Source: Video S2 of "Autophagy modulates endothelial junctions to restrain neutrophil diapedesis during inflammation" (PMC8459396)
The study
The authors cut and restore blood flow (ischemia-reperfusion) in the mouse cremaster muscle to cause acute inflammation, and use confocal intravital microscopy to ask whether the autophagy gene Atg5 in endothelial cells affects how neutrophils cross venule walls.

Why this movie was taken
It is a close view of one endothelial contact in a post-capillary venule of a living, anaesthetised chimeric Atg5ΔEC mouse, during reperfusion after 40 min of ischemia. Deletion is mosaic: tdTomato-positive endothelial cells (magenta) lack Atg5; tdTomato-negative ones (white in the caption's colour key) are wild type. The contact followed lies between one cell of each kind. Neutrophils carry GFP (green); those tracked were isolated from the rest by a computer-made surface. Blue is an injected, non-blocking anti-PECAM-1 antibody marking endothelial junctions. Some frames show blue alone. Methods give about one image stack per 60 s; the printed clock (h:min:s) runs to 1:57:38. Scale bar 5 µm.

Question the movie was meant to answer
How do neutrophils behave at this contact during reperfusion, and what happens to the PECAM-1 labelling there over time?

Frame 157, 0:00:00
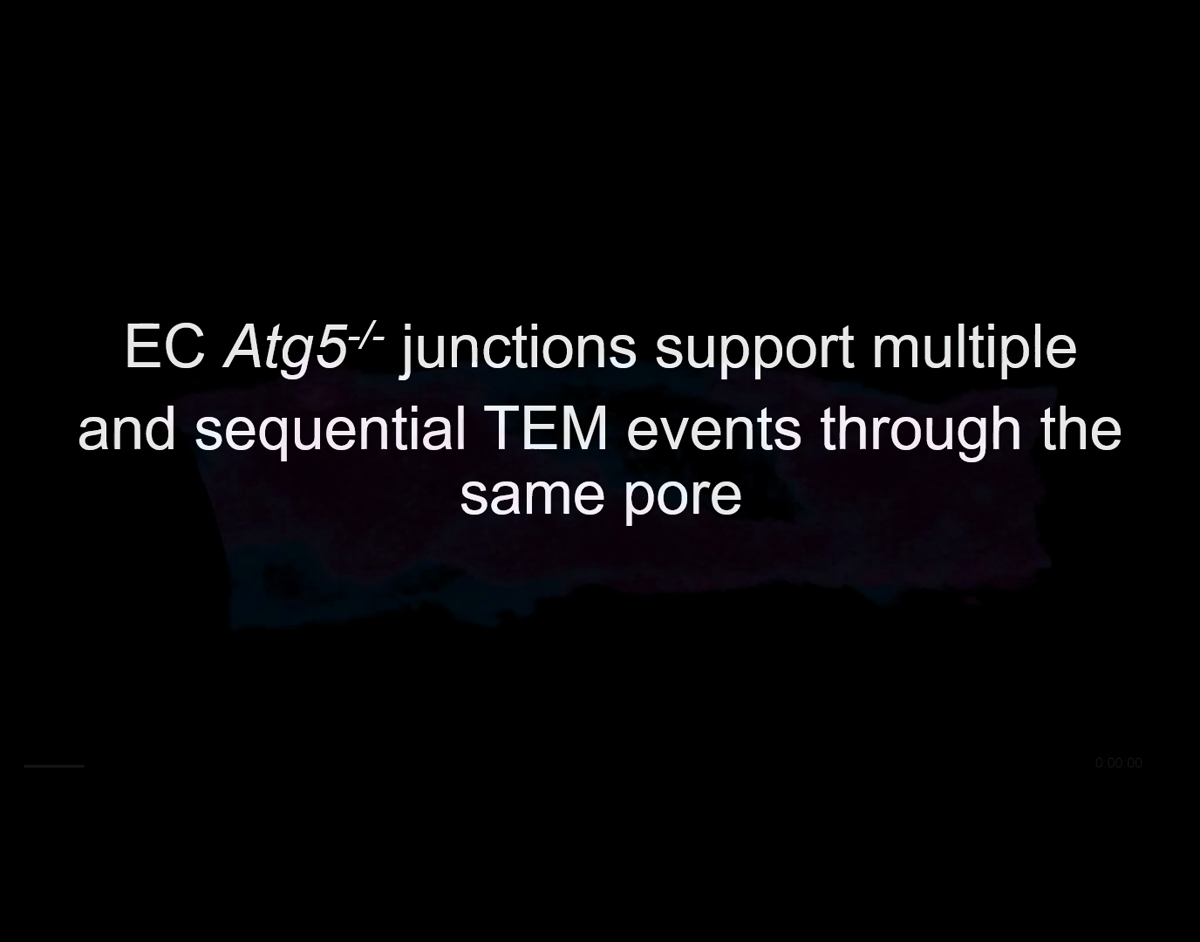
The system is the wall of a post-capillary venule, a single layer of endothelial cells sealed to one another by junctional molecules such as VE-cadherin and PECAM-1, with pericytes and basement membrane beneath. When blood returns to ischemic muscle, oxidants and inflammatory mediators activate this endothelium. In other venules, neutrophils then arrest on ICAM-1 through β2 integrins, crawl to a junction and squeeze through a transient pore, which the endothelial cells normally reseal within minutes.

The mosaic vessel tests whether endothelial Atg5, needed to build autophagosomes, limits this traffic. One plausible route is that autophagy helps remove or recycle junctional proteins such as PECAM-1, so its loss would alter how a contact opens and recovers. Because the chosen contact joins an Atg5-deficient cell to a wild-type one, any effect here would arise with only one partner lacking the gene.

At clock zero a segment of venule wall, carrying tdTomato and PECAM-1 signal, is only faintly visible behind the title, and no neutrophil or pore can be made out. The dimness is a fade-in, so it says nothing about labelling strength. The title's claim of repeated crossings through one pore is the authors' conclusion, still to be checked against the frames.

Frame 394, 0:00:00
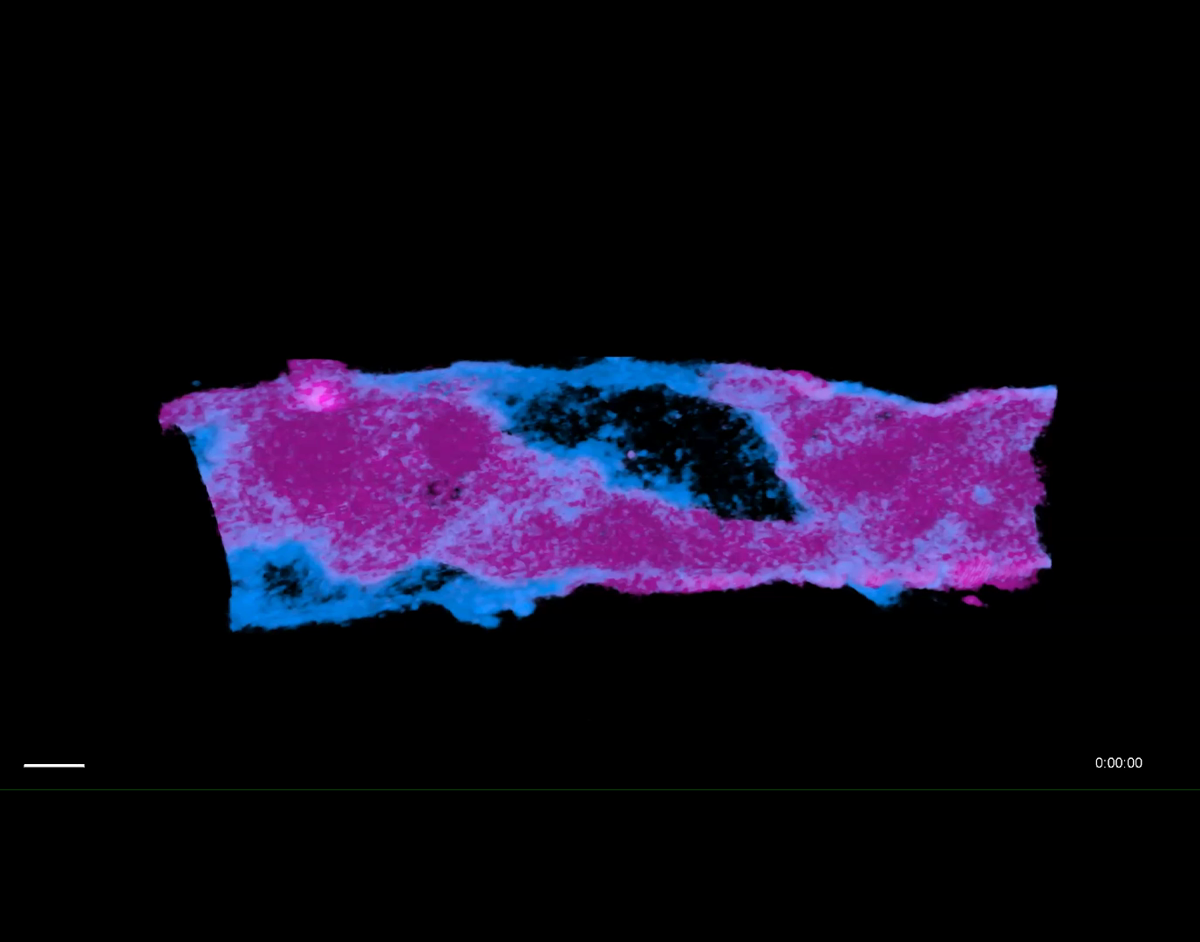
No time has passed, so this is the starting state: a closed, genetically mosaic endothelium in which Atg5-deficient and wild-type cells share one vessel wall. One wild-type cell, lacking tdTomato, is wedged among three labelled Atg5-deficient cells. Its dark centre is its cell body, poor in PECAM-1, and not a hole in the wall.

PECAM-1 is concentrated along the cell borders, where molecules on neighbouring cells bind each other, with sparser patches over the cell bodies. The bands are several micrometres wide in places, probably because thin cell margins overlap and hold PECAM-1 in membrane folds beside the junction, although rendering may broaden them.

The authors call a contact Atg5-deficient if even one partner lacks the gene; the wild-type contact lies along the vessel's upper edge. At the mixed border PECAM-1 looks continuous, with no obvious pore, and no neutrophil is displayed. This gives the baseline for judging any later opening.

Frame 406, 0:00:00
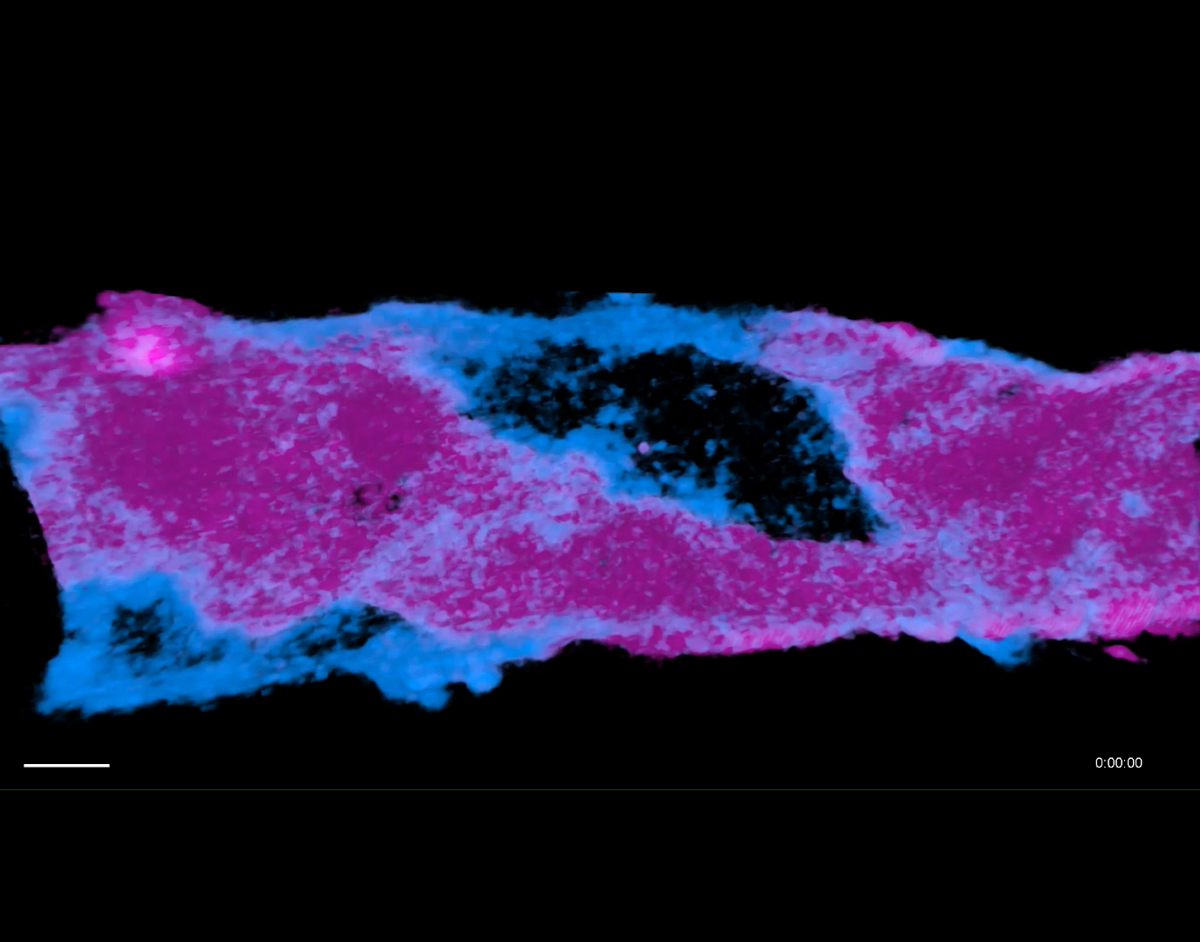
The vessel wall has not changed: the clock still reads zero, and the view only enlarges, with cells and scale bar growing together. The borders are therefore not stretching and the wild-type cell is not spreading.

The closer view does show that PECAM-1 straddles the mixed borders, lying over tdTomato on the Atg5-deficient side and over tdTomato-free membrane on the wild-type side. That fits both partners contributing PECAM-1 to the contact, so losing Atg5 in one has not visibly stripped the junction at this point. The band is broader along some stretches of the wild-type cell's margin than others, perhaps where the cells overlap more.

A second tdTomato-negative, PECAM-1-positive area lies at the vessel's lower edge, so the central cell is probably not the only wild-type one here. No neutrophil or clear junctional gap is visible yet, and the closed baseline stands.

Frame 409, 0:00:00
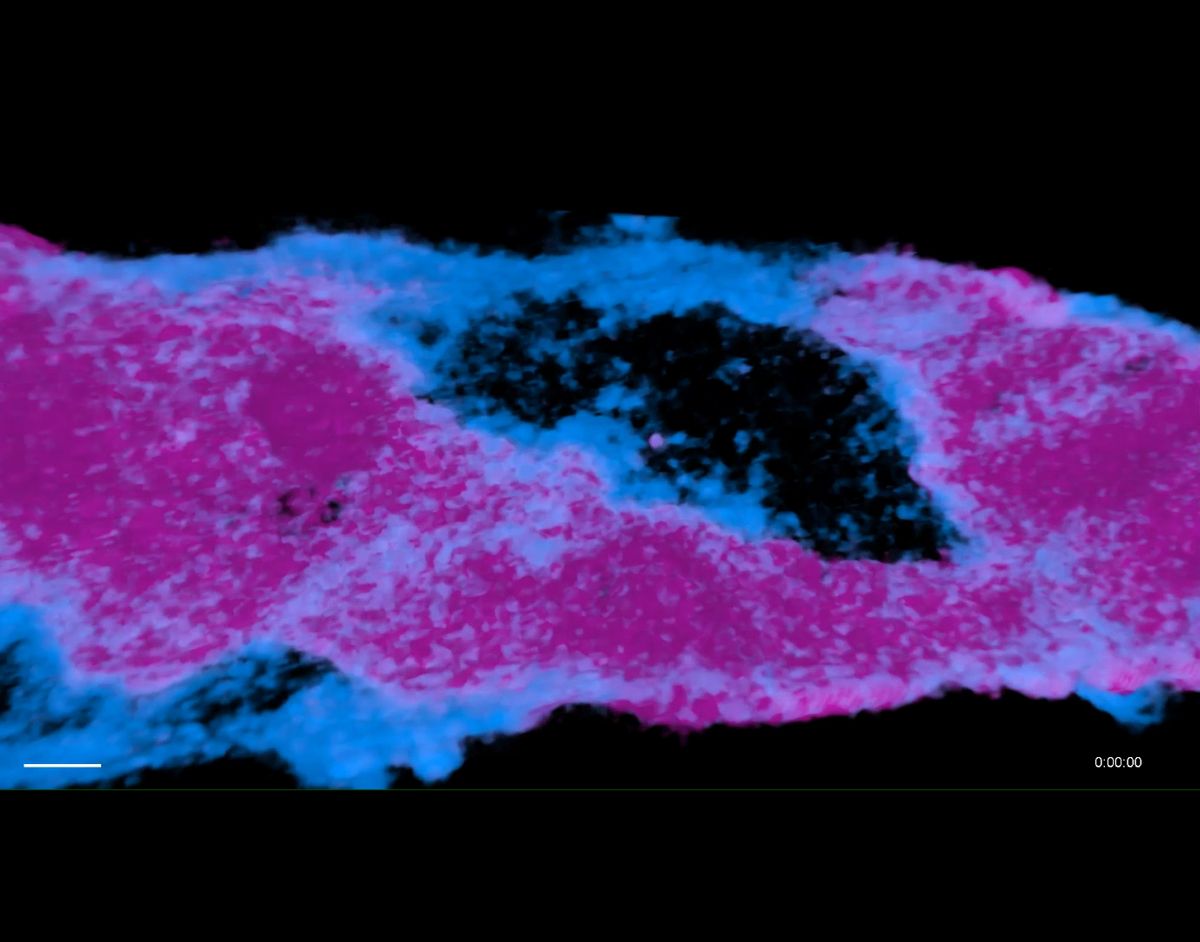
The venule wall has not changed: the clock still reads zero and every border keeps its shape as the view closes in on the wild-type cell. The scale bar no longer grows with the cells, so it was probably reset to a new length and cannot be used to argue that the cells spread.

At this magnification, my earlier description of PECAM-1 as continuous along the mixed border looks too strong. Toward one tip of the wild-type cell, its lower margin has little PECAM-1 on the wild-type side, and the tdTomato-labelled neighbour ends sharply against the dark cell body. This may be a stretch where the margins overlap less or where the Atg5-deficient cell lies over the junction, or it may come from antibody access or rendering. It is not evidence of a pore, since no neutrophil is displayed there and PECAM-1 does not outline an opening. Because it precedes any visible crossing, such unevenness must not later be mistaken for junctional loss caused by neutrophils.

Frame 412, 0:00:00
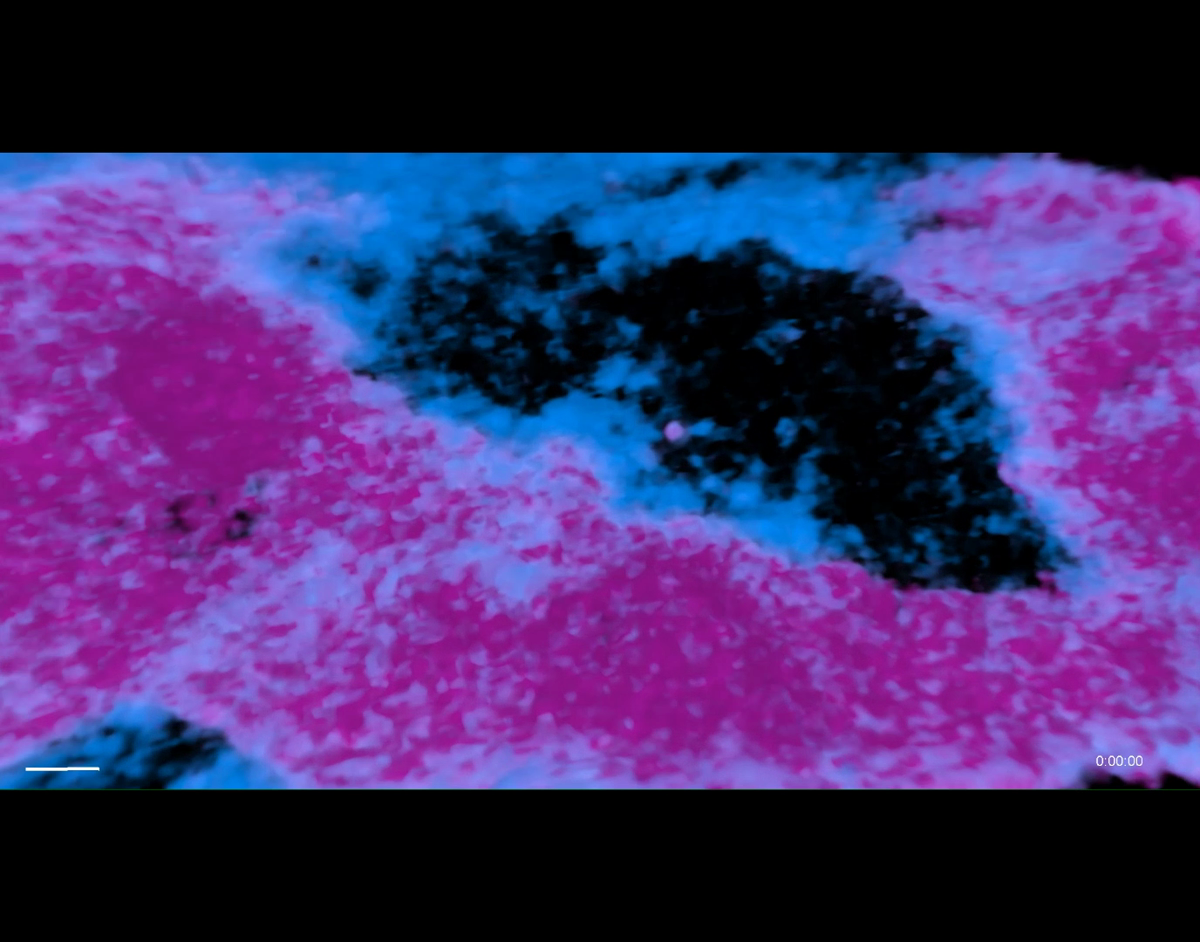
The venule wall has not changed: the clock still reads zero, and the cells only appear larger as the view closes in on the wild-type cell. Both kinds of cell keep the same outlines and PECAM-1 pattern, and no neutrophil is displayed, so the closed baseline stands.

The enlargement shows the wild-type cell's PECAM-1 more clearly. Besides its junctional bands, the cell carries scattered small clusters over its body. These could be non-junctional PECAM-1 on the surface or antibody already taken into vesicles, and a single time point cannot separate the two. A small tdTomato-positive speck beside its lower PECAM-1-rich margin is probably a fragment from a labelled cell, although a fine projection from the neighbour is possible. The tiny spots lacking both signals in one Atg5-deficient cell lie away from its border and have no PECAM-1 rim, so they do not look like junctional pores. All of these features precede any visible crossing.

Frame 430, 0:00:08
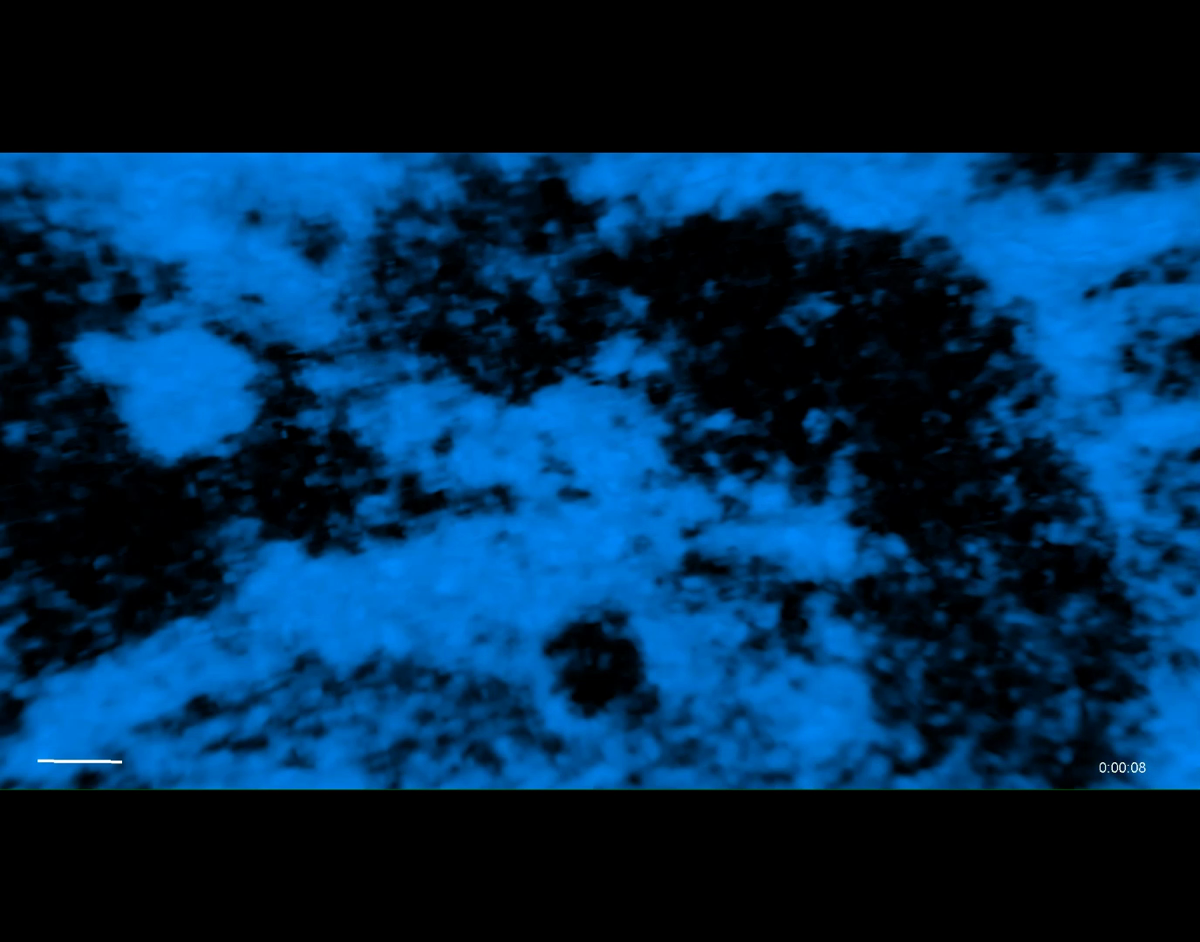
The endothelium has probably not remodelled. Eight seconds is shorter than one image stack, and the wild-type cell keeps its PECAM-1 pattern. With tdTomato no longer displayed, PECAM-1 that it masked in the Atg5-deficient cells becomes visible. A broad band separates two of these cells, and one carries a compact PECAM-1-rich patch over its body. This could be membrane folds or an internal pool, but its cause cannot be read from one time point.

The other cell has a rounded PECAM-1-poor area, roughly 6 µm across. It resembles a pore, but tdTomato covered this site in the merged view and no neutrophil is displayed there, so it may simply be PECAM-poor cell body.

Near the wild-type cell's tip, no continuous PECAM-1 band emerges from beneath the tdTomato edge. That weakens my earlier idea that the neighbour was hiding the junction there. Locally sparse PECAM-1 or deeper cell overlap remains possible, and neither is shown to result from Atg5 loss.

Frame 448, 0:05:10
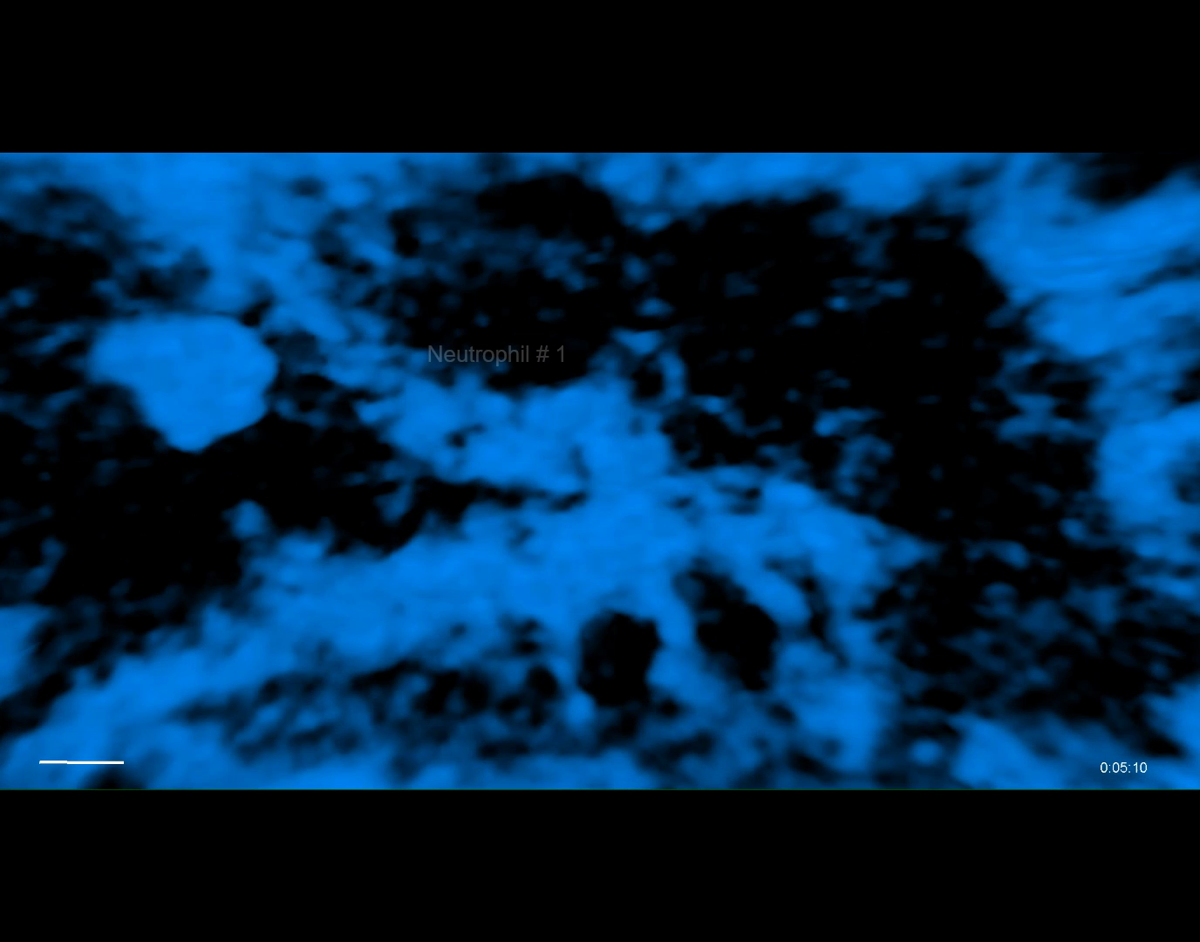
The endothelium already has a weak-looking spot in its PECAM-1 layer before any neutrophil is displayed. At the mixed border, in the corner where the wild-type cell meets two Atg5-deficient ones, a narrow PECAM-1-poor slit recurs in the stacks from 0:01:08 to 0:05:10. It is about 1–2 µm long and 1 µm or less wide, almost vanishes at 0:03:09, and returns. It could be a loose stretch of junction, a dip between overlapping cell margins, or thin labelling. The caption now announces neutrophil #1, but no neutrophil is displayed, so one could also be hidden.

Elsewhere, in the Atg5-deficient territory, PECAM-1 is rearranged on a larger scale. At about 3 minutes a gap interrupts the broad junctional band; over the next two minutes it extends away from the band and rounds up to roughly 5 by 7 µm, about one neutrophil-width from the first PECAM-poor area, while PECAM-1 becomes continuous again where it began. The tissue's slight drift does not explain this, because the compact patch and the first area move together without any such change. Endothelial retraction, a hidden leukocyte or PECAM-1 redistribution within intact membrane are all possible.

The first area persists, changing shape, so it was not momentary noise. My "closed baseline" was too firm, since tdTomato masked this region in the merged view.

